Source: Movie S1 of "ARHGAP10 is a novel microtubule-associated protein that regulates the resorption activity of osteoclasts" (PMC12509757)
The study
The authors ask what the protein ARHGAP10, a GTPase-activating protein for CDC42 and RHOA, does in osteoclasts, the giant multinucleated cells that resorb bone. They use osteoclasts differentiated with RANKL from the mouse macrophage line RAW264.7, with or without CRISPR/Cas9 knockout of Arhgap10. The actin ring is the osteoclast's actin-rich adhesive structure, made of podosomes.

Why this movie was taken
It is the wild-type control (cells that received the empty CRISPR vector), to be compared with a companion movie of Arhgap10 knockout osteoclasts. Cells express LifeAct-mCherry, which labels filamentous actin, shown in greyscale (brighter means more labelled F-actin). Single panel, live imaging on a plastic dish with a 20x air objective at 37 °C, one image every 2 min. The printed clock is hour:min and runs from 00:00 to 03:58. Scale bar 20 µm. The file has 720 frames but only about 120 distinct images, so many are repeats.

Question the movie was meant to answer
How does the F-actin of the actin ring behave over time in a control osteoclast, in position, shape and continuity?

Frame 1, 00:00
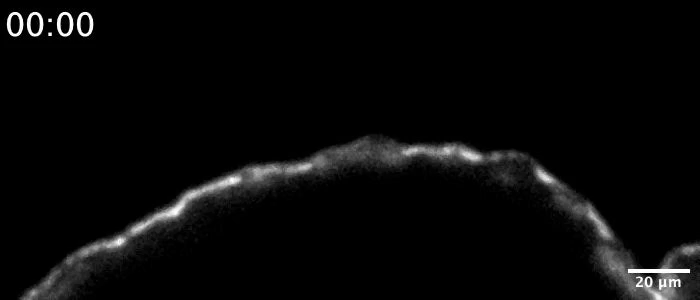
This osteoclast, a giant cell made by fusion of RAW264.7 precursors, has concentrated its F-actin at its margin, where podosomes pack into an adhesive belt. Each podosome has a core of branched actin, built by Arp2/3 downstream of CDC42 and WASP-family proteins, surrounded by integrins and linked to its neighbours by actomyosin cables. Work in other osteoclasts shows that cores turn over within minutes, so a belt persists or moves through constant assembly and loss. On bone the equivalent structure seals off the resorption site; on plastic the belt reports adhesion and cytoskeletal organisation, not resorption. ARHGAP10 should help switch off CDC42 and RHOA, and this control retains it, so the movie sets the baseline for ring position, shape and continuity.

At the start the cell has a largely continuous belt, of which we see an arc about 200 µm across, with an interior nearly empty of F-actin. Actin is unevenly distributed: dense, narrow segments alternate with dimmer, broader ones, including a stretch bulging outward at the crest. Those may be sites of protrusion or belt remodelling, which one frame cannot distinguish. Single podosomes are unresolved. A second F-actin-rich edge, probably a neighbouring cell's, lies close to one flank.

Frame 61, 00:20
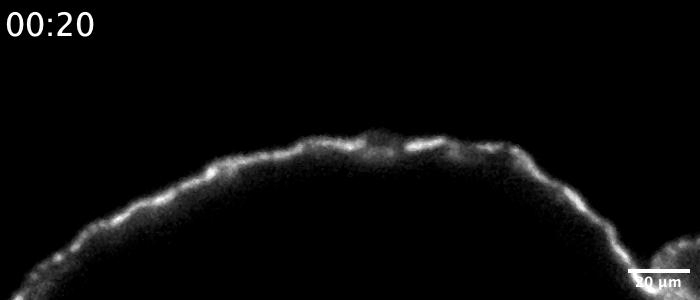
The osteoclast keeps its actin belt at the margin while continually rebuilding it, and the belt creeps outward. Along the shoulder away from the neighbouring cell it advances gradually by about 4-5 µm in 20 min, while the crest and the flank beside the neighbour move less. The overall arc is preserved, so this is slow, uneven expansion.

Within that stable outline, F-actin reorganises in minutes. Short segments dim, broaden or sag inward, then return to a narrow, dense line, as on the neighbour-side flank, which does so repeatedly. Small breaks at 00:12 are largely bridged by 00:16, and a new one lies near the crest at 00:20. The initial crest bulge thus fits transient remodelling better than sustained protrusion.

Podosomes probably assemble at the outer edge as inner ones disassemble, letting the belt move without being dismantled. Whole-edge spreading could contribute; this marker alone cannot separate the two, or show CDC42 or RHOA activity.

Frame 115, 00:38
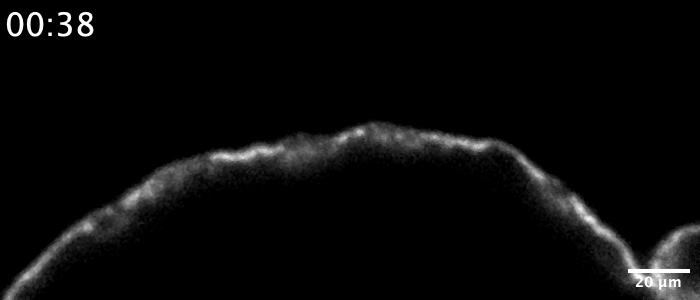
The osteoclast keeps expanding by renewing its actin belt in patches. The shoulder away from the neighbour advances about another 4 µm in 18 min and the crest gains a few micrometres; much of the neighbour-side flank barely moves.

The crest shows a possible step in this process. The hazy zone at 00:20 is replaced by 00:26 by a narrow, dense line near its outer limit, and the crest then holds that position. I would therefore soften my earlier contrast: transient remodelling there may be how the belt protrudes.

Other segments loosen and recover within minutes. The neighbour-side flank splits into two strands at 00:22, rejoins by 00:26, then sheds a faint inward patch at 00:28. Shoulder segments are dense but separated at 00:32-00:34, and part has become broad and dim by 00:38. Probably new podosomes assemble outside while older ones dissolve behind, though local membrane lifting could also blur the F-actin. The neighbour stays a separate, bordered cell, with no visible fusion.

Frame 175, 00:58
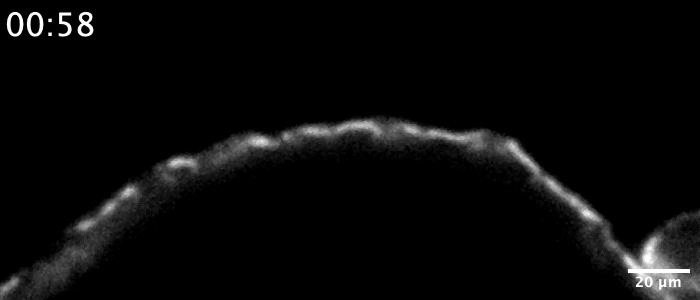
The osteoclast now undergoes its deepest local belt disruption so far, and repairs it within one imaging interval. On the lower shoulder, away from the neighbour, F-actin is already diffuse at 00:44. By 00:48 the belt there has a gap and curls inward by roughly 10 µm, yet at 00:50 a narrow belt again follows the original arc. Podosomes probably disassembled locally, weakening adhesion so that actomyosin tension pulled the edge in, before new adhesions formed. With F-actin alone, loss of the belt without membrane retraction is also possible.

The same stretch is broad and dim again at 00:58, so it appears prone to loosening. The neighbour-side flank also breaks at 00:50 and is bridged by 00:54. The belt can therefore be briefly dismantled in places, more than my earlier notes implied, without lasting loss of the arc.

Net expansion is slower: the upper shoulder, crest and upper flank each gain about 2 µm, while the mid and lower flank beside the neighbour have stayed within about 1 µm of their starting line for the whole hour. The neighbour remains separate.

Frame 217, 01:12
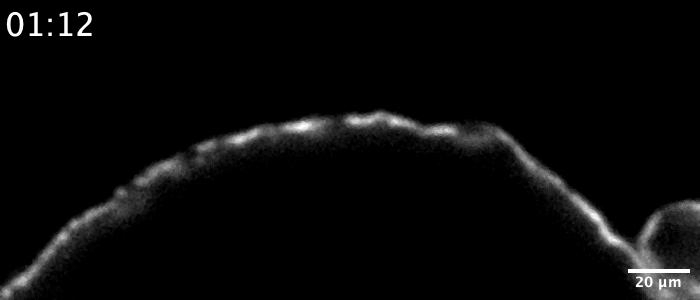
The osteoclast takes its lower shoulder through a second cycle of belt loss and repair, confirming that this stretch is prone to loosening. The belt tightens there by 01:02, then at 01:04 splits into a faint outer strand and an inner strand roughly 8 µm behind it. By 01:06 the outer strand is mostly gone and the F-actin is diffuse; at 01:08 the belt hooks inward, yet by 01:12 a continuous line again follows the arc. This lasts longer than the 00:48 episode, so repair is not always complete within one interval. The leftover outer strand suggests the membrane was still extended when the belt split, with podosome loss probably preceding any retraction.

The neighbour-side flank absorbs its faint inward patch by 01:02 and stays mostly continuous. Crest and upper shoulder advance only 2-3 µm. The neighbour's rim alternates between diffuse and narrow F-actin, so rapid remodelling is not confined to this osteoclast, and its border remains distinct.

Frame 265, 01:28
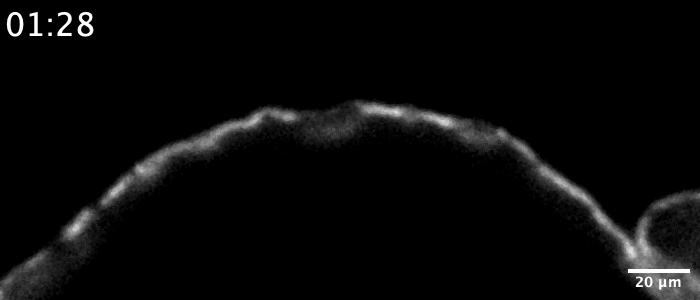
The osteoclast loosens and rebuilds its belt at several sites, so loosening is not confined to the lower shoulder, although over this first hour and a half that stretch is found broadened about twice as often as most of the rest. The neighbour-side flank is compact at 01:16, but by 01:20 its F-actin spreads into a diffuse band roughly 10 µm deep, with a faint strand left at the outer edge. It is still broad at 01:22, then a narrow line by 01:24, back along the arc. The surviving outer strand again suggests that podosomes dispersed or disassembled without full membrane retraction. At 01:28 the belt beside the crest has a gap of about 20 µm with faint F-actin behind it, while the lower shoulder is diffuse again.

Expansion continues despite this: the upper shoulder and crest gain about 3-5 µm, but the lower shoulder and mid-flank show no clear advance. The neighbour's rim becomes diffuse at 01:16 and recovers by 01:22. Timing thus differs between sites, suggesting local control of podosome turnover rather than whole-belt collapse. The cells remain separately bordered.

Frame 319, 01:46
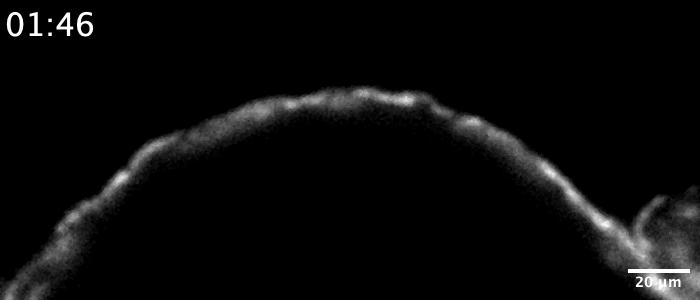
The neighbouring cell now shows the deeper disruption, while the osteoclast keeps repairing its own belt. The neighbour's arched rim gives way at 01:36 to a diffuse, slanting band, re-forms as a narrow arc by 01:40, then loses its outer part. By 01:46 only a short strand remains beside the contact, with patchy F-actin behind it. Podosomes there probably dispersed faster than they were rebuilt, possibly with local edge retraction. The surviving strand still separates the cells above their contact, with no clear sign of fusion.

In the osteoclast, the crest gap is largely bridged by 01:30, as the neighbour-side flank sags into a diffuse band. That flank is narrow again by 01:36, breaks with an inward step at 01:42, and is continuous by 01:46. These staggered repairs further support local control of podosome turnover. The crest and upper shoulder gain roughly 4 µm; the flank shows little net advance. Part of the lower shoulder also moves outward, despite diffuse F-actin, so loosening there does not preclude expansion.

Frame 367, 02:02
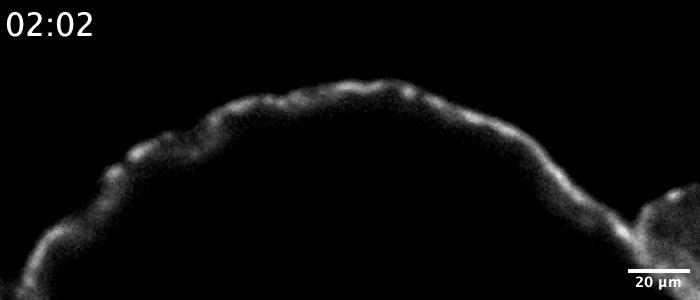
The neighbouring cell rapidly rebuilds its rim, while the osteoclast's own belt keeps cycling between compact and loosened states. By 01:48 the neighbour has a nearly complete domed arc again. The rim thins and fragments between 01:50 and 01:56, then returns by 01:58 and is continuous at 02:02. That quick return makes the edge retraction I suggested at 01:46 less likely; podosome actin was probably lost beneath a largely extended membrane, though rapid re-extension remains possible. The cells keep separate outlines above their contact.

In the osteoclast, part of the upper shoulder sags inward at 01:50 and is restored by 01:54. After near-continuity at 01:56, that shoulder becomes diffuse again while the neighbour-side flank sheds an inward patch of F-actin. By 02:02 the flank is narrow and continuous, but the shoulder carries two inward scallops, so repair there is incomplete.

The crest and upper flank gain about 2-3 µm, the scalloped upper shoulder gains little, and the belt on the lowest shoulder ends about 5 µm farther in than at 01:40. That stretch steepens as it draws back, the first net inward shift that is not undone within a few minutes. Local turnover therefore now accompanies expansion on one side and slight withdrawal on the other.

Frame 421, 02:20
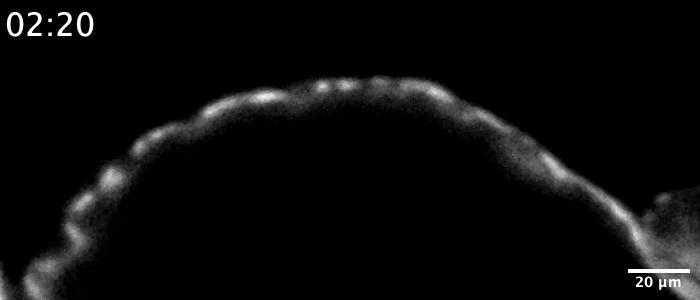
The osteoclast loosens its belt on both sides at once, then rebuilds it within about 4 min. By 02:10 the lower shoulder and the neighbour-side flank each carry a diffuse band of F-actin roughly 10 µm deep, while the crest stays narrow and nearly continuous, which argues against a simple focus shift. By 02:14 both sides again have narrow belts along the arc. Local control of podosome turnover still fits, but this overlap leaves room for a shared influence, such as changing tension across the cell; one coincidence cannot decide.

Repair does not hold everywhere. The upper shoulder loses its 02:02 scallops, but the lower shoulder folds inward again by 02:20, and the mid-flank has an inward F-actin patch.

Growth begins to change sides. The lower flank, still for the first hour and a quarter, gains about 3 µm, and the upper shoulder regains its scalloped ground, while the lower shoulder makes no lasting advance and the crest gains only about 1 µm. The neighbour's rim re-forms at 02:08, then fades to isolated spots, with no clear sign of fusion. By 02:20 another F-actin-rich edge, probably a third cell's, has entered the view a few micrometres outside the lower shoulder.

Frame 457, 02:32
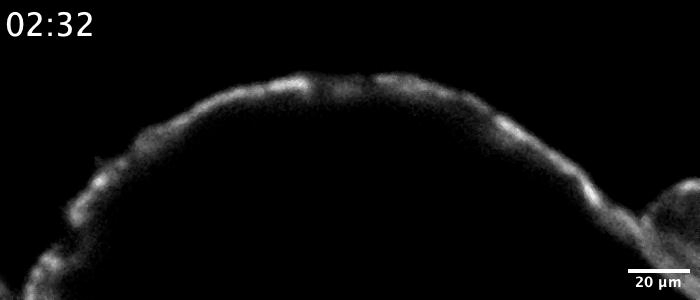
The osteoclast passes the loosened state from one belt segment to another, so repair on one side coincides with loss elsewhere. By 02:22 the lower-shoulder fold has straightened, while F-actin on the lower flank slips inward; by 02:24 that flank is a diffuse band roughly 10 µm deep. It is a narrow line again at 02:26, but two minutes later the lower shoulder has opened a gap. At 02:30 an inward-curled but nearly continuous belt bridges it, and at 02:32 it is interrupted again, when the crest also has a gap of about 20 µm with faint F-actin inside it. This staggering favours local podosome turnover over the shared influence I considered at 02:20.

From 02:28 a faint wisp of F-actin stays in place just outside the shoulder belt, perhaps a small protrusion or retraction fibre; it hints that membrane extends beyond the belt there. Upper shoulder and mid-flank gain only 2-3 µm, and the lower shoulder shows no net advance. The neighbour's rim partly re-forms, dims at 02:26, then returns as an arc, its border still separate above the contact. The third cell's edge stays close outside the lower shoulder.

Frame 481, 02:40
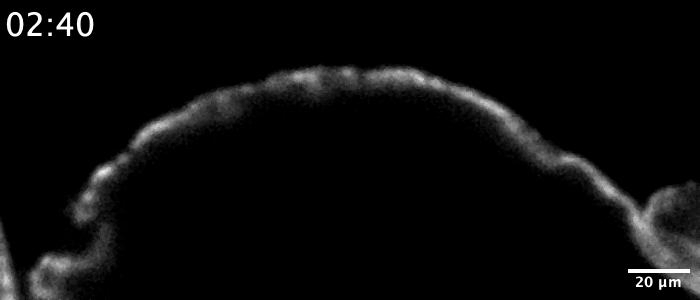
The osteoclast now keeps an inward fold on its lower shoulder instead of straightening it quickly. The gap at 02:32 becomes lined with F-actin by 02:36-02:38, and by 02:40 the belt follows a notch about 10 µm deep, dimmer at its inner turn. The concave course favours real edge retraction more than earlier transient losses did: podosome loss probably weakened adhesion, actomyosin pulled the margin in, and new podosomes formed along it. Belt displacement beneath extended membrane remains possible. The third cell's edge draws closer outside this shoulder, without clear contact.

The neighbour-side flank instead moves outward through remodelling. Compact at 02:34, it loosens into a deep, diffuse band at 02:36, then re-forms as a narrow line by 02:38. Its lower part ends about 3 µm ahead of 02:32, while the mid-flank sags again at 02:40. This flank hardly moved during the first hour and a half, yet has gained about 7 µm since 02:02, over a period in which the lower shoulder stalled and folded, so the side that spreads has changed. The crest gap is largely bridged, with a gain of about 2 µm. Local expansion and retraction thus coexist. The neighbour's rim fades and returns, its border still distinct above the contact.

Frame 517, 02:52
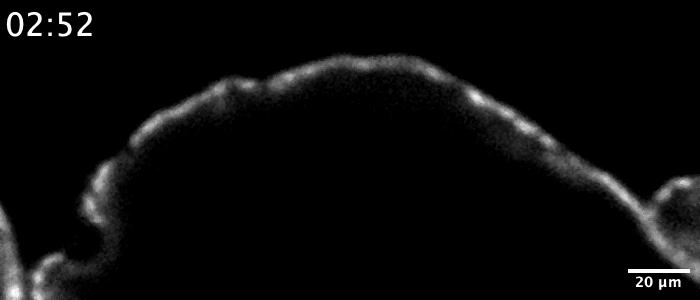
The osteoclast holds its lower-shoulder notch for the full 12 min, while elsewhere it repairs the belt and spreads. The F-actin lining becomes nearly continuous at 02:44, then fades to roughly a third of that brightness by 02:52, as the inner turn and the upper lip each end about 3 µm farther in. Deepening as the lining fades strengthens the case for real edge retraction. The dim lining probably means few, loosely packed podosomes, too weakly adhesive to hold the margin or push it back out, though F-actin alone cannot show the membrane.

The neighbour-side flank contrasts with this. Its lower gap at 02:42 is bridged by 02:44; at 02:48 the mid-flank opens for nearly 20 µm over diffuse F-actin. A thin belt with an inward step spans it at 02:50, and by 02:52 it is a straight, beaded line with faint F-actin behind, probably not yet disassembled. The earlier sag is filled, gaining about 4 µm locally, and the crest gains about 4 µm.

The third cell's edge draws slightly nearer the shoulder without clear contact. The neighbour's rim fades, then re-forms.

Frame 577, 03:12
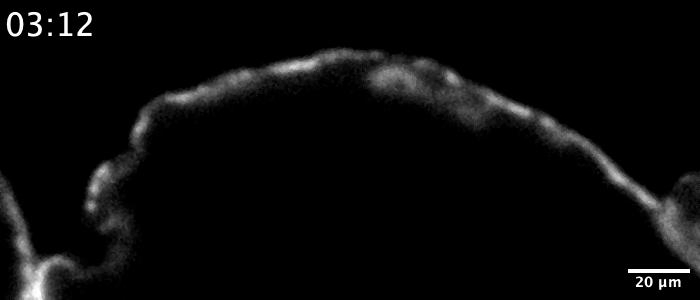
The osteoclast keeps spreading on both sides of its crest while its lower shoulder stays folded inward, and there it now meets the third cell. That cell's edge comes about 6 µm closer, and by 03:08 the two F-actin edges converge in a bright junction that is still there at 03:12. The two outlines remain distinct above it, so this looks like contact or overlap. In other RAW264.7 osteoclasts the podosome belt can turn into a zipper-like actin structure at a contact before fusion (PMC5550915); a plain bright junction at this resolution cannot show whether that is starting, and there is no sign of fusion. The notch beside it deepens by about 4 µm and keeps its dim lining, which further favours real edge retraction with weak adhesion.

Elsewhere the belt is still rebuilt in patches. The upper shoulder broadens at 03:04-03:08 and is narrow again by 03:12, about 3-5 µm ahead. The flank opens two gaps at 03:08; the lower one closes by 03:12, and that stretch gains 3-5 µm. Its junction with the first neighbour also shifts toward that cell, probably because the osteoclast pushes or slides against it. F-actin now splits between crest and flank into a thin outer strand and a diffuse inner band, probably new podosomes outside older, dissolving ones.

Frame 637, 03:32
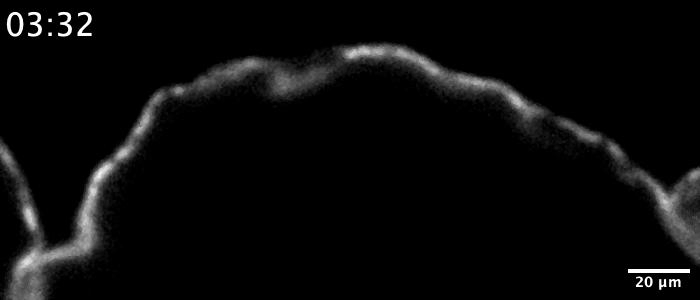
The osteoclast now repairs its longest-lasting defect: the lower-shoulder notch, open for nearly an hour, fills within about 15 min. F-actin first returns as a faint, broad band and only then condenses. The margin's inner turn stays put until 03:18, then moves out by about 8 µm between 03:18 and 03:22, while its lining is still dim. The lining brightens from 03:24, and by 03:28 it is dense at the inner turn, with the stretch toward the third cell straightened. By 03:32 that turn lies roughly 13 µm farther out than at 03:12, in a continuous belt with a sharp corner. Much of the ground is thus regained before a dense belt exists, which weakens my idea that scarce podosomes alone were holding this edge back. Probably membrane and sparse actin spread in first and podosomes then packed behind them; podosomes rebuilding under membrane that had stayed extended also fits. Meanwhile the notch's upper lip stays within about 1 µm of one place from 02:52 to 03:30 while crest and flank advance, so their advance in that period is not field drift.

The third cell's rim becomes diffuse at 03:22 and recovers while the contact persists, with no clear sign of fusion.

The double strand between crest and flank resolves into one belt by 03:24, and much of the flank and upper shoulder gains 2-4 µm. Turnover continues: between upper shoulder and crest, F-actin sags inward at 03:32.

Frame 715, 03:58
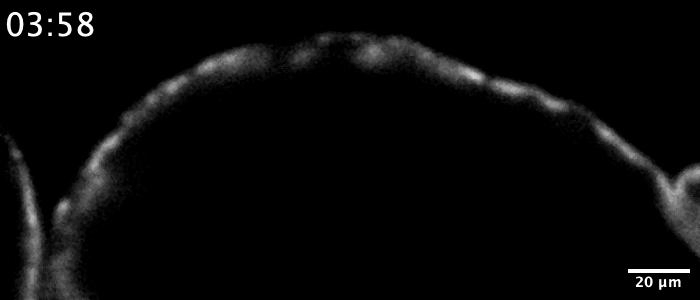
The osteoclast finishes filling in its lower-shoulder notch, then loosens the new belt there. By 03:36 the corner straightens, and by 03:40 a narrow belt runs to the third cell, roughly 7 µm ahead at the old corner. Here a compact belt is present as the edge advances, unlike the dim spread that began the repair.

The third cell then loses the upper part of its rim at 03:42, keeping a bright strand a few micrometres from the osteoclast's belt, and F-actin near the contact is diffuse on both sides at 03:44. By 03:46 both belts have re-formed and meet. The osteoclast's belt breaks beside the contact at 03:48, is a dim band about 10 µm deep on that shoulder at 03:52, meets the third cell's again at 03:56, and at 03:58 is partly re-formed with a narrow dark space between the two. The contact thus opens and closes over minutes, as each belt turns over, and the last image need not mean that the cells have parted. There is no sign of fusion.

Elsewhere, the sag beside the crest fills, and a hooked gap on the lower flank at 03:44 closes by 03:46. Crest and flank gain 3-4 µm, though the crest ends patchy. Over four hours, this control osteoclast maintains its peripheral belt through local loss and repair while expanding unevenly.

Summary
This RANKL-differentiated control osteoclast keeps F-actin in a peripheral podosome belt by repeatedly losing and rebuilding short segments. Compact lines loosen into bands up to about 10 µm deep, break or curl inward, and usually return within 2-4 min at a given spot, rarely as long as 10 (for example 00:48-00:50 and 02:24-02:26). That is close to the 1-5 min lifespan reported for single podosomes, which is shorter still in belts (PMC3457939). Belt thickness varies together only over roughly 10 µm of margin, so control looks local; the two-sided loosening near 02:10 is probably coincidence. A lower-shoulder notch is the exception: it opens around 02:28-02:32, persists for nearly an hour, and fills by 03:40.

The crest moves outward by roughly 33 µm in four hours, about 8 µm/h, but the rest of the margin takes turns. Until about 01:46 the shoulder side advances 15-18 µm while the mid-flank beside the neighbour moves by about 1 µm. Afterwards the lower shoulder stalls, pulls back and folds, while the flank gains about 20 µm. Stage drift is unlikely to explain this: between 02:52 and 03:30 the notch's upper lip stays within about 1 µm of one place while crest and flank advance. Podosome assembly outside older, dissolving ones is the likely mechanism, but single podosomes are not resolved. The neighbours meet the osteoclast without visible fusion.

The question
The visible actin belt stays peripheral and broadly arched, but it is neither fixed nor always continuous. Its position shifts outward at crest and upper shoulder throughout and at the flank mainly after about 02:00 (compare 00:00, 01:46 and 03:58). Its contour is locally scalloped at 02:02 and notched at 02:52, then smoother at 03:58. Continuity is lost and mostly regained; the final crest and lower shoulder remain patchy or diffuse.

The movie answers this clearly for local shape and continuity and largely for position, although much of the cell is outside the field and no substrate mark is visible. Two-minute sampling is coarse: thickness at one spot is nearly unrelated from one image to the next. In the companion knockout movie, measured the same way, the belt is broadened (over 7 µm thick) in about 28% of samples against 12% here, and over longer stretches, yet spots narrow again as quickly. With one cell each, this is a lead, not a result, and plastic shows nothing about resorption.

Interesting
First, the notch refills with faint, broad F-actin at 03:18-03:22, regaining about 8 µm before its lining becomes dense at 03:24-03:30. Spreading may therefore begin before podosomes pack, with the belt consolidating it; I am fairly confident in the order, less in the cause. Membrane, vinculin and LifeAct imaging, with acute Arp2/3 or myosin inhibition, could separate adhesion, retraction and belt movement beneath extended membrane.

Second, the spreading side changes from shoulder to flank around 02:00, near the time the lower shoulder pulls back and before the third cell's edge enters view at 02:20. A shifting balance of CDC42 and RHOA activity or of tension could drive this; the switch is clear, the cause a guess. Activity biosensors and whole-cell views, in control and knockout cells, could test it.

Third, contacts keep distinct F-actin borders, and the third cell's bright junction of 03:08-03:12 later opens and closes within minutes (apart at 03:42, together at 03:46 and 03:56, apart at 03:58). In other RAW264.7 osteoclasts belts can become a zipper-like fusion structure at contacts (PMC5550915); none is resolved here. Belt turnover may delay fusion, or these cells may not be fusion-competent. I am confident in the visible borders, not in the explanation. Two-colour membrane and cytoplasmic mixing over longer imaging would test it.

